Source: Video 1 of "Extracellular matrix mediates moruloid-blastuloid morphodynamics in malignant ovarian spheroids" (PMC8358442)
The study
The authors grow human ovarian cancer cell lines, and cells from patients' ascites, in suspension on non-adhesive dishes where they form multicellular clusters. They compare early clusters (cultured 1-2 days, called "moruloid") with mature ones (about 7 days, called "blastuloid") and test what the extracellular matrix does in them.

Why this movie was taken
It is part of the basic description of cell behaviour inside spheroids, and shows an early (moruloid) one. The spheroid was made from a mixed suspension of OVCAR3 cells stably expressing either GFP (green) or RFP (red), so that individual cells can be told apart; the colours are cell labels and do not report any activity. No drug treatment is mentioned. The spheroid was immobilised on 4% noble agar in defined medium and imaged by confocal microscopy. There is a single panel. The methods state one image every 15 min for 6 h, but the file has 29 frames, so the exact timing is unsure. No clock or scale bar is visible.

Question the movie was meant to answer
Do cells inside an early spheroid keep or change their positions relative to one another over time?

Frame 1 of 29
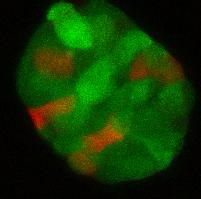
This is an early, moruloid cluster of OVCAR3 ovarian carcinoma cells, a model of the multicellular aggregates that float in patients' ascites. OVCAR3 cells are epithelial. In suspension, such cells generally hold together through cadherin junctions coupled to cortical actomyosin, and contact with neighbours helps them survive without a substrate. The same junctions can either lock neighbours in place or be remodelled so that cells slide past one another, and the experiment asks which happens here. GFP and RFP serve only as identity tags, and differences in brightness between cells probably reflect expression level and depth.

The cluster is already cohesive: cells are packed against each other under a mostly smooth, rounded outline, with no obvious central lumen in this optical section. The fewer RFP cells are scattered singly or in small groups among GFP cells, as expected from a mixed suspension. Cell shapes are far from uniform. One RFP cell forms a wedge reaching the surface, another is angular between neighbours, and GFP cells in the interior are elongated. A strongly GFP-expressing cell at the margin ends in a rounded knob that protrudes beyond the contour. These shapes could come from tight packing or active crawling; a single frame cannot separate them, but the tagged cells provide landmarks for testing whether neighbours change.

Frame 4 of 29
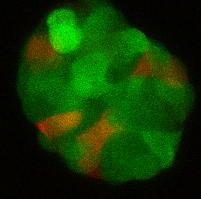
The cells are changing position relative to one another while the cluster stays cohesive, so at least some junctions are probably being remodelled rather than locked. The RFP cell near the strongly GFP-expressing marginal cell shifts step by step toward the surface and comes to lie against it, closing the gap that GFP neighbours filled. The RFP wedge cell moves the opposite way along that flank, toward the angular RFP cell, so the distance between the two flank RFP cells grows by about half. Rotation in the plane would carry both the same way and cannot explain this. About half of the change falls between the first two frames, when the whole section alters most, so settling or a small focal shift may add to it. The RFP pair on the far side barely moves, so motion is uneven.

Cells also change shape. The bright GFP cell draws its knob into a shorter, broader body, the wedge's surface end narrows, and the outline becomes more scalloped, consistent with actomyosin reshaping of cell cortices. The two lower RFP cells, already touching in frame 1, now meet along a broader front, probably an enlarged contact, although movement through the optical section could also produce this and the central GFP cell's broadening.

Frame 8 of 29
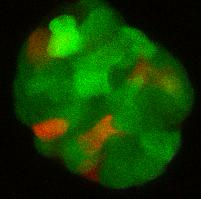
The cells keep sliding and reshaping without the cluster coming apart, which fits continued turnover of junctions under actomyosin tension. The strongly GFP-expressing cell's body stays almost in place, while the RFP cell beside it shifts outward along its flank and partly overlaps it in depth. Only the uncovered part of the RFP cell narrows; its RFP-positive area grows slightly. The pair therefore slip past each other yet stay in contact. The GFP cell's base widens and a neck again sets off its outer knob, so the knob's withdrawal was only partial and reversible. This could be cortical constriction or a bleb-like bulge.

The RFP wedge cell keeps its surface position but pulls in its inner end, becoming short and rounded. GFP cells occupy the space it leaves, widening its separation from the angular RFP cell, which sharpens into pointed inner corners, possibly protrusions or corners pulled by neighbours. The contact between the two lower RFP cells narrows to a neck by frame 6 and is broken by a dim gap in frames 7 and 8, so it was transient or a sectioning effect. The far RFP pair reached the surface until frame 5. By frame 8 a GFP-positive layer lies outside it, so a GFP neighbour has slid over it or the cells have shifted in depth.

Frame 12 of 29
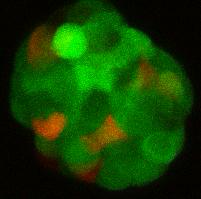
Shape change dominates this interval, while the tagged cells keep roughly the same neighbours. The strongly GFP-expressing cell absorbs its knob and becomes a nearly perfect sphere, mostly between frames 10 and 12, so the knob was again reversible. A GFP-positive patch beside it, overlapping the RFP neighbour in frames 9 to 11, also disappears, possibly a short protrusion being withdrawn. Such rounding implies that cortical tension now outweighs adhesion to neighbours. Mitotic entry is one candidate, but loosened adhesion, early death or a change of depth could look similar; a later division would settle it.

Elsewhere, the central GFP cell becomes concave as a dim neighbour pushes up or rises into the plane beneath it, and the angular RFP cell draws out into concave-sided points. These cells probably yield to rounder, stiffer neighbours, so not every point need be an active protrusion. The RFP wedge cell folds into a notched shape, its inner end turning toward the cluster interior.

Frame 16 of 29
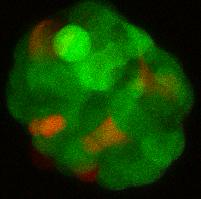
The cells keep deforming against one another, but the tagged cells hold nearly the same neighbours, so this is mostly local reshaping rather than exchange of places. The strongly GFP-expressing cell stays spherical at nearly constant size. It neither shrinks nor fragments, which weakens early apoptosis as the cause of rounding, but it does not divide either. Mitosis remains possible, as does a sustained rise in cortical tension or loosened adhesion. Its RFP neighbour looks like a crescent only because the sphere overlaps its inner part. RFP itself still fills a dome that extends partly under or over the sphere, with its outer edge moving along the surface. From about frame 14 the dome's interior begins to dim relative to its outer rim, so cytoplasm is thinning there or something RFP-negative is entering the section.

The central GFP cell loses its concave inner edge, which becomes convex by frame 16 as the dim neighbour is displaced or leaves the plane. The indentation was therefore reversible, suggesting that the balance of pressure between these cells shifted. The RFP wedge cell opens its notch and elongates toward the surface. A faint RFP cell, barely detectable at frame 12, now forms a bulge at the surface nearby, moving outward or into the section. The angular RFP cell barely moves, showing that motility is still uneven.

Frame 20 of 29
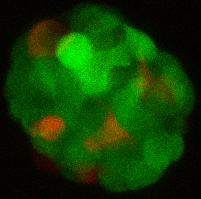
The strongly GFP-expressing cell and its RFP neighbour keep slipping past each other, now mainly along the inward-outward axis. The GFP cell moves steadily deeper, by about a fifth of its diameter, while the RFP cell holds the surface beside and partly outside it. The RFP cell looks broader because less of it is hidden by the sphere. Its RFP-positive area does not increase, and its interior keeps dimming behind a brighter outer rim, so it is becoming hollow in this section rather than swelling. Neither cell loses contact, so position within the cluster can change without detachment. The GFP cell is still round and undivided, which makes ordinary mitosis less likely, though the uncertain timing prevents ruling it out. Its border with the central GFP cell becomes less distinct as the two press together, perhaps because adhesion broadens or because they overlap in depth.

The angular RFP cell, nearly still before, sends out a thin inner tip in frames 17 to 19 that curves along a rounded, dim neighbour and has mostly faded by frame 20, leaving the cell more sharply three-pointed. That fits an exploratory protrusion or squeezing between rounder neighbours. The RFP wedge cell reverses its elongation into a compact oval, and GFP replaces RFP at its outer tip, suggesting that a neighbour is beginning to cover it. The central GFP cell narrows.

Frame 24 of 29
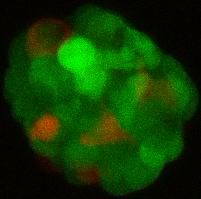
The RFP cell at the surface becomes a shell. The dimming of its interior completes into a nearly closed RFP ring by frames 21 to 22, around a rounded, weakly GFP-positive centre, and a thin RFP rim reaches along the strongly GFP-expressing cell. The RFP cell may be wrapped around a dim GFP neighbour. However, GFP in the centre stays level while RFP falls, so nothing shows a GFP cell rising into the plane. A large vacuole with out-of-focus GFP behind it would look similar.

The strongly GFP-expressing cell stays round, moves further inward and does not divide, while its RFP overlap fades, leaving a cleaner boundary. The central GFP cell narrows and stays pressed against it, so their contact is more durable than most shape changes here. Part of that narrowing is a separation. A GFP body that had merged with the central cell in this section is drawn out toward the far surface, and a dim gap begins to divide the two.

The RFP wedge cell rounds up and shifts slightly outward, and the angular RFP cell blunts its apex as its base spreads. Both remain among GFP neighbours. The far RFP pair lies still deeper beneath its GFP cover, so even quieter cells are slowly changing depth.

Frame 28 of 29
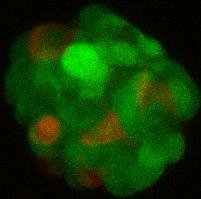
The strongly GFP-expressing cell remains spherical and undivided as it moves further inward. The central GFP cell lies against and partly under or over its inner side, so their border blurs in frames 25 to 27 and sharpens again by frame 28, while the central cell's inner part fades. Overlap in depth explains this better than a loss of rounding. If images are 15 min apart, the cell has stayed round for about 4 h, too long for ordinary mitosis. The RFP shell shifts inward with it and thickens on its far side, so these two now travel together rather than slipping past each other.

Nearby GFP cells also round up and separate. The body beside the central cell becomes a distinct block next to the sphere, and a surface GFP cell beyond it shrinks into a small knob with a thin GFP-positive strand along the surface, possibly a stretched edge of the cell. The RFP wedge cell becomes nearly circular and keeps a thin GFP-positive rim on its outer flank. The angular RFP cell sharpens its apex and withdraws one basal tip. The cluster stays cohesive throughout: tagged cells change depth, shape and contacts, but mostly within their local neighbourhoods, so this early spheroid is neither rigid nor freely mixing.

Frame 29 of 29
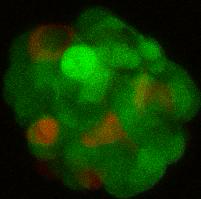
The strongly GFP-expressing cell ends the movie round and undivided, at nearly the size it had when it first rounded. Its border with the central GFP cell is clear, with the central cell showing as a separate body beneath it. Since rounding it has moved toward the cluster centre by about half its own diameter while keeping contact with neighbours, although growth of the section around it contributes to its apparent depth.

The RFP shell is still a nearly closed ring around its dim, rounded interior. That fits either an RFP cell wrapped around a weakly GFP-positive neighbour or a cell with a large vacuole, and one optical section cannot decide. The RFP wedge cell stays rounded with its GFP-positive outer rim, and the angular RFP cell blunts its apex.

Over the whole movie, cells did change relative position, most clearly near the surface, while the cluster stayed cohesive. The far RFP pair, which touched the surface at the start, ends beneath a GFP-positive layer. Most tagged cells remained in their neighbourhoods, probably because junctions are remodelled locally without being lost.

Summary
Early OVCAR3 spheroids hold together through cell–cell adhesion, probably cadherin junctions coupled to cortical actomyosin. If those junctions turn over locally, cells can slide and deform without detaching. Between frames 1 and 8, an RFP cell moved outward against the strongly GFP-expressing marginal cell, while the RFP wedge cell moved the opposite way along the same flank and shortened. The GFP cell reshaped and then absorbed its knob, became spherical by frame 12, then moved inward by about half its diameter and pressed against the central GFP cell. It was round and undivided at frame 29. Its RFP neighbour, partly overlapped by the sphere, dimmed in its interior from about frame 14 and formed a nearly closed ring from frames 21–22 onward. The wedge cell rounded up; the angular RFP cell changed its points but barely moved. The far RFP pair lost the surface to a GFP-positive layer between frames 5 and 8 and came to lie deeper. The cluster stayed cohesive while its outline went from smooth to lobed. At the stated 15 min interval the movie lasts about 7 h, but the methods give 6 h, so times are approximate.

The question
Cells in this early spheroid do change relative positions, but unevenly and mostly locally. Between frames 1 and 8 the two RFP cells on one flank separate, and one gains contact with the strongly GFP-expressing cell. In-plane rotation cannot explain this, though a focal shift or tilt may add to the large change between the first two frames. The steadier evidence comes later: between frames 12 and 29 the GFP sphere moves inward and presses against the central GFP cell, although the section around it also grows. The far RFP pair moves from the surface to beneath GFP cells. The angular RFP cell largely keeps its place.

The companion movie of a mature spheroid supports the contrast. Once its lumen has collapsed abruptly, its tagged cells hold nearly the same arrangement to the end. In other work from OVCAR3 spheroids, mature ones had more E-cadherin and were more elastic than early ones [PMC11949850], which would fit easier sliding here.

The movie answers the question partly. Movement is clear, but one optical section cannot separate all neighbour exchange from depth shifts, most GFP cells cannot be individually tracked, and this is one spheroid.

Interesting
1. The RFP ring around a dim, weakly GFP-positive interior (nearly closed from frames 21–22) could be one cell wrapping another, perhaps an early cell-in-cell event such as entosis, or a large vacuole. GFP in the centre does not rise as the ring forms, so entry of a GFP cell is not shown. The ring is clear; its cause is uncertain. Z-stacks with a membrane dye would distinguish these. Entosis depends on Rho/ROCK contractility of the inner cell [PMC12524069], so ROCK inhibition would test it.

2. The strongly GFP-expressing cell stays spherical for 18 frames (12–29) without dividing or fragmenting. Sustained cortical tension, weakened adhesion or mitotic arrest could explain this. I am confident of the rounding but not of its cause. Histone, myosin and E-cadherin reporters, with longer imaging, would help.

3. The outline becomes lobed as several cells round up. Uneven surfaces are typical of moruloids [PMC12590526], so this may be normal fluctuation, or surface cells may be losing compaction, which could matter for shedding, although none is seen to detach. Imaging stress or depth drift could contribute. The change is clear, its meaning a guess. Comparing spheroids imaged at low light or only at the endpoints, with and without myosin inhibition, would test it.

